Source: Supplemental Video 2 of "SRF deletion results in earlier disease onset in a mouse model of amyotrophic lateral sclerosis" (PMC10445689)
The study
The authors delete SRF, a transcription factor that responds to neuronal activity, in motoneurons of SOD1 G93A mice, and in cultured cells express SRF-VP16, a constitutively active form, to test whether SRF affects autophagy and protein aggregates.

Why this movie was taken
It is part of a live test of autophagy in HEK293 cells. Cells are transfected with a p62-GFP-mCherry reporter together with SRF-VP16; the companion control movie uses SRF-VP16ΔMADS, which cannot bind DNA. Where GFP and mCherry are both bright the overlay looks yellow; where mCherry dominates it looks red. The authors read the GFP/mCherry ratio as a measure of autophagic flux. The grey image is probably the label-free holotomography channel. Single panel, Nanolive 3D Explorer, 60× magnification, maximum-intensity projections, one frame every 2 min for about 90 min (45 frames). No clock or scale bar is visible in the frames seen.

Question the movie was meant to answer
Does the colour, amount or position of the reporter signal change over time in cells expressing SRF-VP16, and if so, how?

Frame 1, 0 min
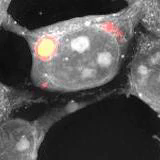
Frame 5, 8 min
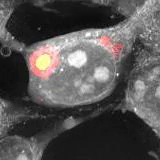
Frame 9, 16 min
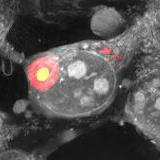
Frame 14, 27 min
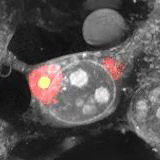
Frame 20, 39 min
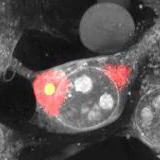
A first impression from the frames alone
MCherry territory expands while the core bright in both tags vanishes: p62 body dissolving rather than acidifying?. Frames: the core bright in both tags shrinks and is gone by 57 min, while the mCherry-dominant area spreads at both ends of the nucleus, continues after the core has gone, and never resolves into separate vesicles. Established: p62 bodies are condensates that can exchange molecules with the cytosol; lysosomal delivery normally gives discrete mCherry puncta and eventually loss of tagged protein. Inference: the body may be releasing p62 into the cytoplasm, so that diluted GFP falls below its display threshold while mCherry, if displayed more sensitively, stays visible. The overlay could then look like high flux without p62 entering lysosomes. SRF targets include many actin genes, so an effect on condensate stability or cytoskeletal anchoring is possible but untested. Bleaching of GFP, maturation of mCherry or a changing display could give the same picture.

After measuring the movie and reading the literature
Spread of red p62 signal is not dependable
In one cell a green-and-red p62 clump loses its green while red appears to spread, but the paper's own stills of that cell show the red area shrinking over the same hour, so at least one of the two displays was changed and the spread cannot be taken as p62 leaking out of a dissolving clump.

p62 gathers ubiquitinated cargo into bodies that autophagosomes can engulf. A p62-GFP-mCherry reporter should turn from yellow to red inside an acid lysosome, because acid dims GFP more than mCherry. The first reader saw the yellow core of one body shrink while red spread at both ends of the nucleus, and asked whether the body was dissolving.

The deciding tests could not be run: total GFP and mCherry, bafilomycin, LAMP1 and FRAP. Red is clipped in 40-50% of coloured pixels in all eight frames tested, so the movie shows where a signal crosses a cutoff, not how much protein is there. Everything below concerns one cell; no second SRF-VP16 p62 movie exists.

The change is visible. Yellow falls from 204 px to zero at frame 27, and red area rises from 460 to about 1600 px near the body and from 184 to 1050 px at the far pool. The body keeps its place beside a nucleolus to about half a pixel over frames 1-26, so drift is not the cause.

The paper's stills of the same cell contradict the spread. In Fig. 8C red fills much of the cytoplasm at 0 min; in Fig. 8D, at 60 min, the far pool is a faint trace. In the movie that pool grows over the same hour. Both cannot hold if each display was fixed, so the mCherry display changed in the movie, the figure or both. Which one is not known. A test for rising display gain in the movie found none: noise and edge slope at the red margin are about the same in frames 1 and 45. Compression makes that test weak, but it counts against my reading, and I put a display cause at about 0.55. A real mCherry rise stays open.

Against full dissolution, GFP returns at the body in 2 of 17 late frames and in 0 of 34 frame-positions at control sites. A grey disc that I first took as a persisting body failed its control and is withdrawn.

The relative loss of GFP is better founded: the authors plot it for 20 cells per group, only with SRF-VP16 (Fig. 8I). Its cause is untested here. Bleaching can turn EGFP from green towards red in living HEK293 cells, but the single control body keeps GFP for 91 frames, under exposure that is not documented.

That p62 bodies are gels or droplets that can exchange or disperse is known. What would be new, SRF loosening them, is not supported (about 0.06). The useful result is a caution: movie and figure disagree about mCherry, and raw channel intensities are needed.

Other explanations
A. Body dissolving into cytosol (the reader's idea), about 0.08. Seen for: core shrinks, red grows, no vesicles; no display-gain change detected. Against: Fig. 8C,D show cytoplasmic red going down, although the figure may be the rescaled one; GFP returns at the body in 2 of 17 late frames against 0 of 34 control frame-positions. Needs conserved total signal: not testable (clipped).
B. Acidification or lysosomal delivery (authors' reading), about 0.3 as the main cause of the GFP fall. For: Fig. 8I, n=20 cells each, ratio about 0.78 to 0.42 only with SRF-VP16. Against: one large body, no new red puncta, and no bafilomycin passage found; it does not by itself explain red growth at the far pool.
C. GFP photobleaching, about 0.3 as the main cause of the GFP fall. For: gradual fall; EGFP bleaches in live HEK293T cells and gains red signal (PMC3528736). Against: the one control body keeps GFP for 91 frames and the control's cytoplasmic G/R rises from 0.61 to 0.96, and Fig. 8I controls do not fall. Equal exposure is not documented.
D. Real mCherry rise by synthesis or maturation, about 0.25 for the red growth. For: smooth growth at both pools; far-pool 95th-percentile red excess 103 to 139. Against: Fig. 8D.
E. Focus or drift, about 0.05. Body-to-nucleolus offset SD is 0.5-0.6 px over frames 1-26.
The GFP-fall causes (B, C) and red-growth causes (display, A, D) answer different questions, so their probabilities are not one sum.

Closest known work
Nearest: PMC7782522 (opened, passages): p62 bodies are low-liquidity gels in GFP-p62 cells, dispersed within 5 min by hexanediol, and platforms for autophagosome formation. Same: bodies can disperse. Differs: chemical dispersal, no SRF, no dual-tag ratio. Left as new: only the untested idea that SRF activity loosens bodies so as to mimic flux, which this movie does not support.
PMC5939046 (opened, passages): p62 bodies are viscous liquid droplets with FRAP recovery. Differs: no spontaneous dissolution mimicking flux in the passages read.
PMC3528736 (opened, passages): EGFP in live HEK293T/HEK293 bleaches and gains red signal, faster with medium vitamins. Same: green-to-red change without acid. Differs: intense bleaching light, no p62.
PMC4207750 and PMC11864615 (search openings only, not opened): tandem reporters; PMC4207750 notes EGFP still emits at about pH 6.
PMC10445689 (source, opened): reports the colour change as flux.

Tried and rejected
Integrated mCherry and GFP conservation, and search for a depleted mCherry centre: impossible because of clipping. Grey-channel body outline in frames 1-26: follows the yellow overlay edge. Late grey disc: withdrawn after control positions gave equal or larger values at 2 of 9 sites. Display-gain test by noise and edge slope: no rise, counts against movie rescaling, weak because of compression. Video 1 as a bleaching control: limited by different frame count (91 against 45) and different colour scaling. Videos 3 and 4: different assay.

